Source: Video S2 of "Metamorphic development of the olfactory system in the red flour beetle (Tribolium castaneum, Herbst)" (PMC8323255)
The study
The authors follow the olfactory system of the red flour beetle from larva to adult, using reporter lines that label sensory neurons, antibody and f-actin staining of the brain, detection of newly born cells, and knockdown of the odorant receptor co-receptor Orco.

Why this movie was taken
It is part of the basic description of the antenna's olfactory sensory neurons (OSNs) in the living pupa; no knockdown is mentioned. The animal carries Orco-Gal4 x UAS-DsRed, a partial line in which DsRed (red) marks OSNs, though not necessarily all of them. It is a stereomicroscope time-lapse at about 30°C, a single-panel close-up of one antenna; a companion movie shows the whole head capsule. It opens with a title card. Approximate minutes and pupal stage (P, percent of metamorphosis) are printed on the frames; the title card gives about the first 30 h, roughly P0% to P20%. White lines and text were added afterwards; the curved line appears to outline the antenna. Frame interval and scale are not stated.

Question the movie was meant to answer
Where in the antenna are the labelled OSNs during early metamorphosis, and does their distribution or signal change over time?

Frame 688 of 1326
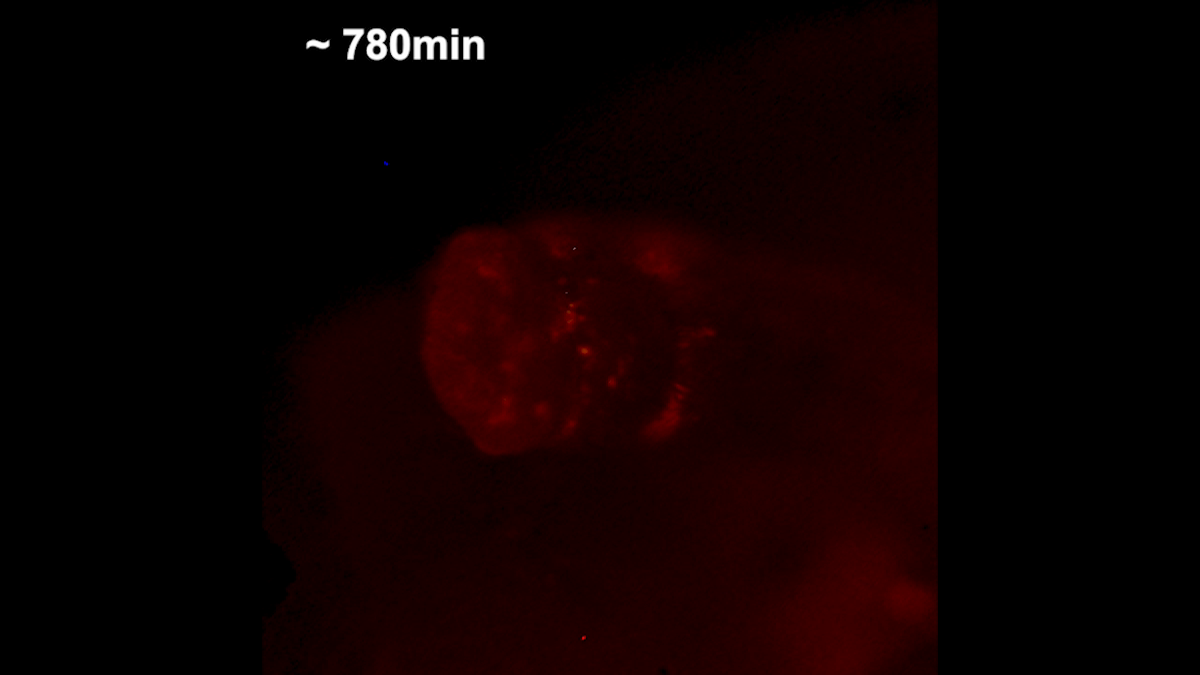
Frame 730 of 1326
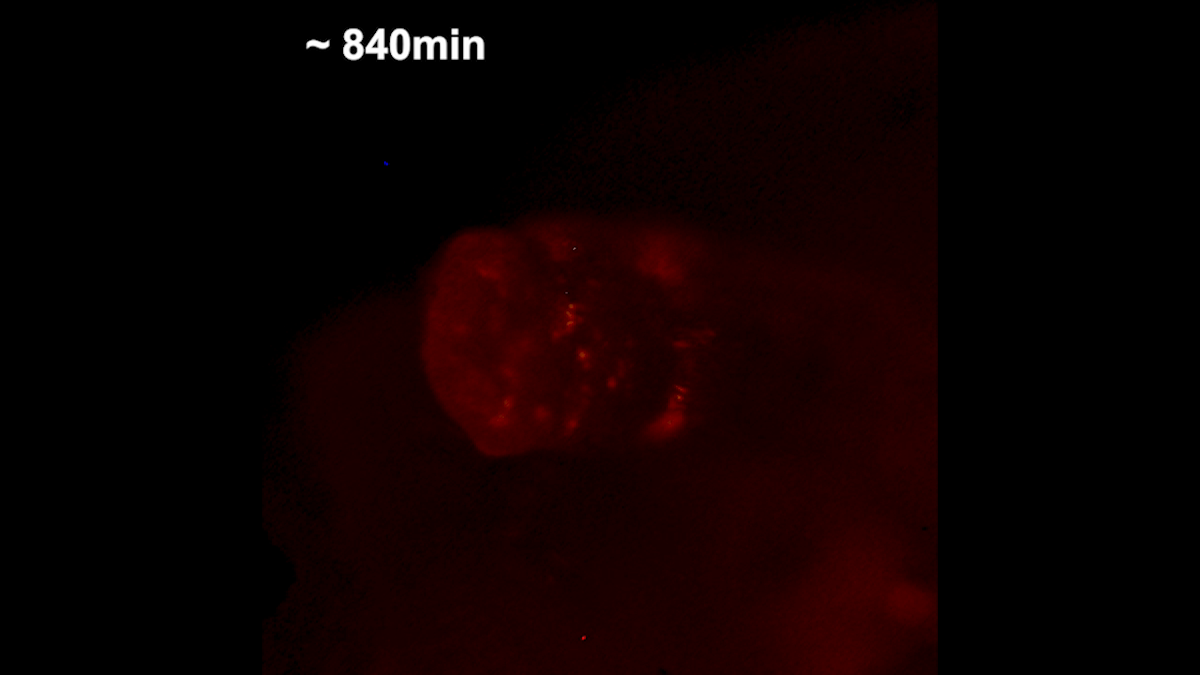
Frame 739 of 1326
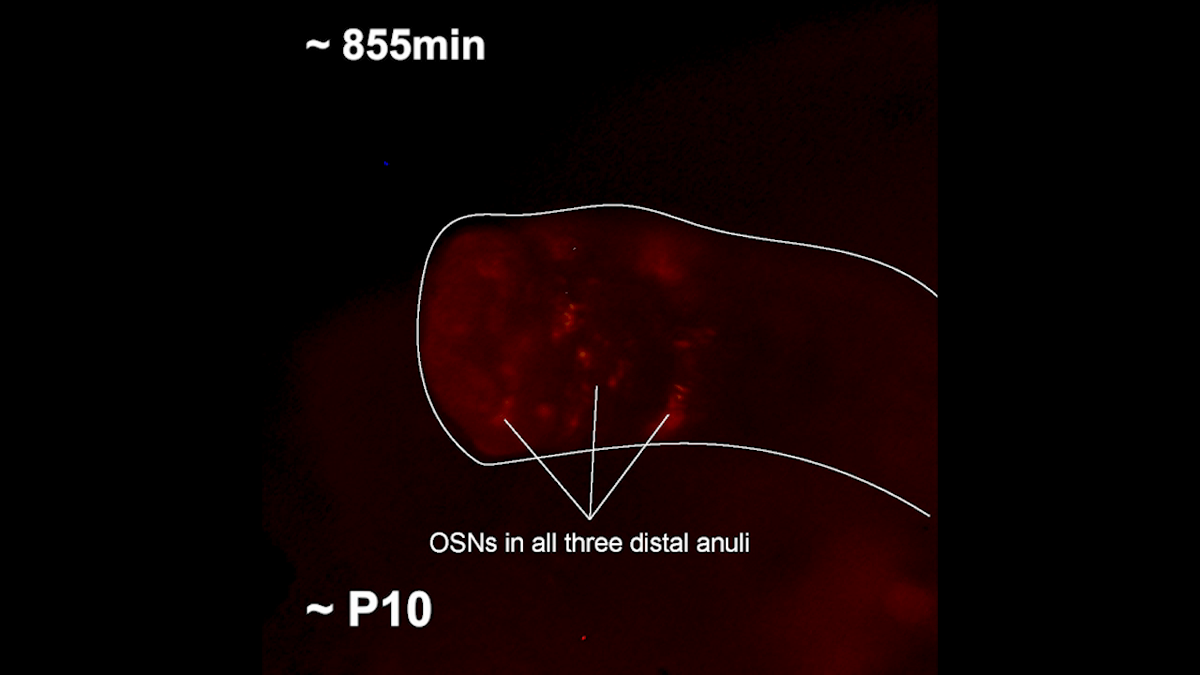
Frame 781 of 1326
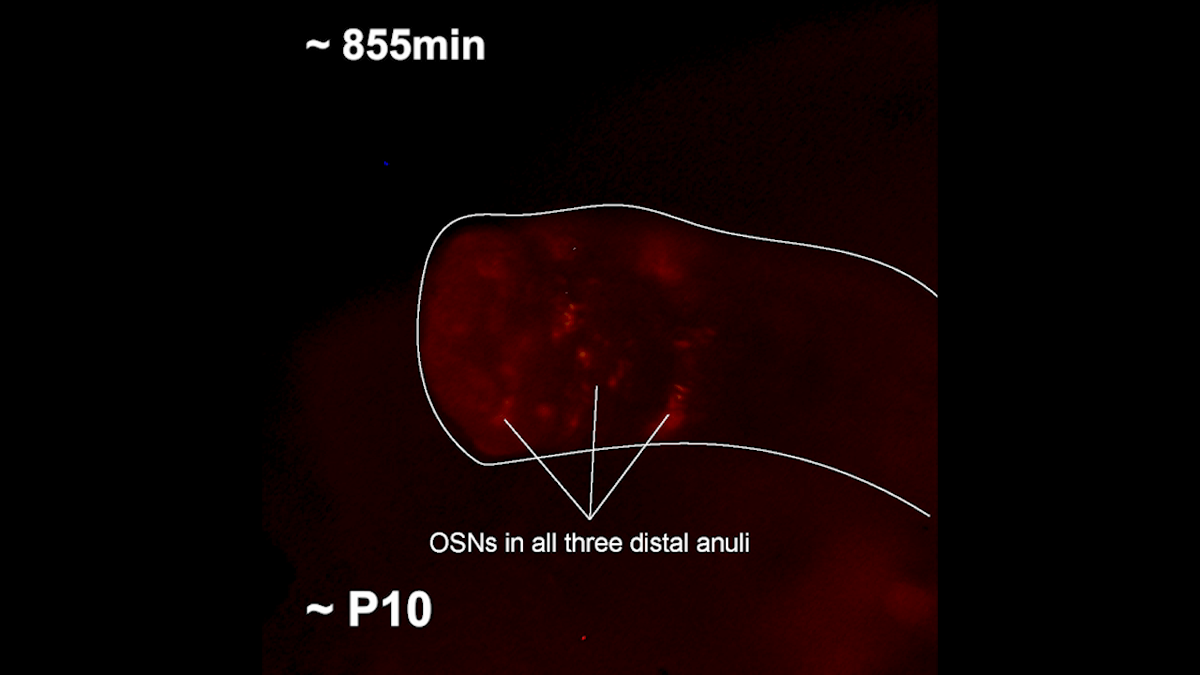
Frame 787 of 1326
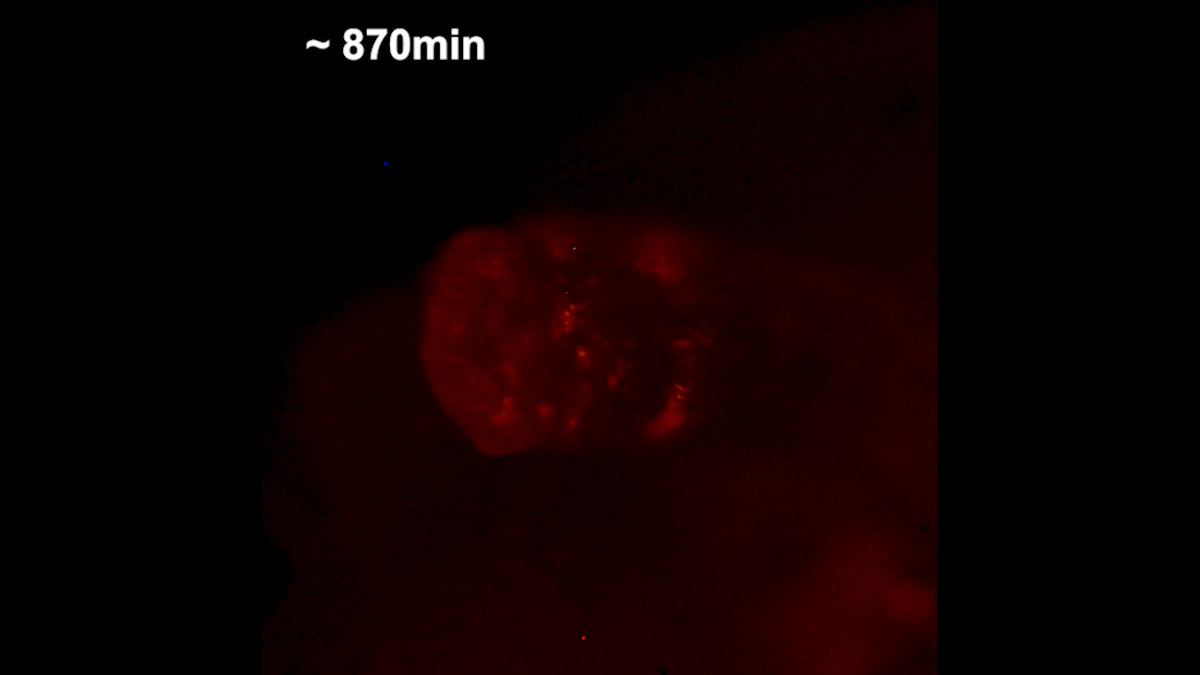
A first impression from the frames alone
Evenly spaced strokes grow into a labyrinth-like mesh. Seen: two or three short parallel strokes at ~630-840 min become a stack of about equally spaced wavy lines by ~1245-1365 min, then a branching mesh with dark spaces. The spacing seems similar as the lines join, which suggests a shared organising structure rather than random cell positions. Inference: OSNs may fill ridges of a folded epithelium while support cells or grooves stay dark. Bundled dendrites or axons could look similar. A less regular mesh in the middle annulus makes a common mechanism worth testing.

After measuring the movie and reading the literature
Crowding smell neurons form an uneven mesh
In one antenna of a beetle pupa, the glow of smell neurons in one band grows from a few slanted strokes into a mesh, but the spacing is not shown to be regular, and crowded neurons with parallel fibres could explain most of it.

Tests first. Deciding between folds, cuticle wrinkles and cell crowding needs sections or a second channel; neither is available. The test I could run, whether the mesh follows older lines, came out against a general effect.

In the one antenna filmed at this scale, the proximal band of smell neurons turns from two or three oblique strokes (by about frames 517-598) into a branched mesh (frames 1117-1273). The mesh repeats between images and is not saturated, although the display makes it look crisper than it is, and its dark gaps are only dimmer.

The claim of even, conserved spacing is not supported. Gaps are 8-9 px around frames 787-900 and 9-18 px later, and smoothed random blobs are about as regular. A shared mechanism with the middle annulus is not supported either: lines are coherent in the proximal band (0.26-0.35 from frame 787) but not in the middle one (0.10-0.15).

I found faint striations in and above the area at frames 178-400, before the patch brightens. One line, picked after seeing the kymograph, keeps a correlation of 0.65-0.89 with its first template to the end. That suggested surface relief as a template. Counting without selection weakens it. Three of 12 early windows persist, two of them overlapping, against 0 of 12 in background and 2 of 12 in the middle annulus. Only 1 of 10 late ridges traces back. From frame 753 the score is 1 of 10, the same as the middle annulus. Faint lines can be lost in tracking, so this does not exclude relief; I put it at about 22%.

The better explanation, about 60%, is ordinary. As neurons are added, cell bodies and roughly parallel fibres crowd the annulus and blur together. The stroke spacing is about one cell width by an inferred scale. The same line in adults shows packed cell bodies with near-parallel dendrites (Fig. 8B, an Orco-knockdown animal), and adult segment 9 carries a ring of about 14 basiconic sensilla. Against this, P20% confocal shows beads rather than strokes. Which cell parts form the lines is untested.

The source paper reports the three bands and rising neuron number, not the mesh, in what I read. The nearest paper opened, PMC5067906, gives the adult arrangement. What remains new is the live appearance in one antenna and one early line of unknown nature. The companion movie cannot resolve either.

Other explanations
(1) Relief (pupal-cuticle wrinkles or epithelial folds) shapes the strokes, about 0.22. For: early striations; one persistent line (r 0.65-0.89); ROI B r 0.28-0.46 late, null p at most 0.024. Against: 3 of 12 forward is not clearly above controls (2 of 24), 1 of 10 backward from the mesh, 1 of 10 from frame 753 as in the control; ROI A falls from 0.53 to -0.09, ROI C to about 0.1. Cuticle and epithelium cannot be separated.
(2) Early striations are weak DsRed in the same cells or fibres, about 0.12. One usable colour; not excluded.
(3) Self-organised labyrinth of OSNs and support cells with a set spacing, about 0.03. Spacing changes and is no more regular than the null.
(4) Display, compression or focus artefact alone, about 0.03. The pattern repeats across images, but static texture, display and blur contribute.

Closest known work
PMC5067906 (opened, passages), nearest: adult Tribolium club, partial Orco-Gal4 line described there; about 14 sensilla basiconica on segment 9 in a ring, dendrites converging per sensillum. Same organ; adult and fixed, no developing mesh. Left as new: only the live appearance of strokes and mesh in one antenna, and one line that precedes the bright signal. PMC1789077 (opened, passages): Manduca antennal primordia corrugated, valleys at annular boundaries, sensory zones at annulus borders; another insect, transverse folds. PMC5655322 (opened, passages): bifurcating epithelial furrows in a beetle horn; another organ, unfolded at pupation. PMC11226553 (opened, passages): sensory clusters at fixed places in locust antennal annuli; embryo. PMC8323255 (source, opened).

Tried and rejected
General early template for the mesh, my first reading: rejected as a general claim by 3 of 12 forward (controls 0 of 12 and 2 of 12), 1 of 10 backward, and 1 of 10 against 1 of 10. Even spacing: not separable from smoothed noise. Common pattern with the middle annulus: low line coherence there. First template match limited to 5 px missed the 10-16 px drift; replaced by chained tracking. The line at the top of ROI A was dropped because its flipped template matched nearly as well. Background ROIs also keep r 0.28-0.40 at the end. Chained tracking can lose faint lines, so the low counts do not prove absence. A check stopped before its background arm. Other movie too coarse.

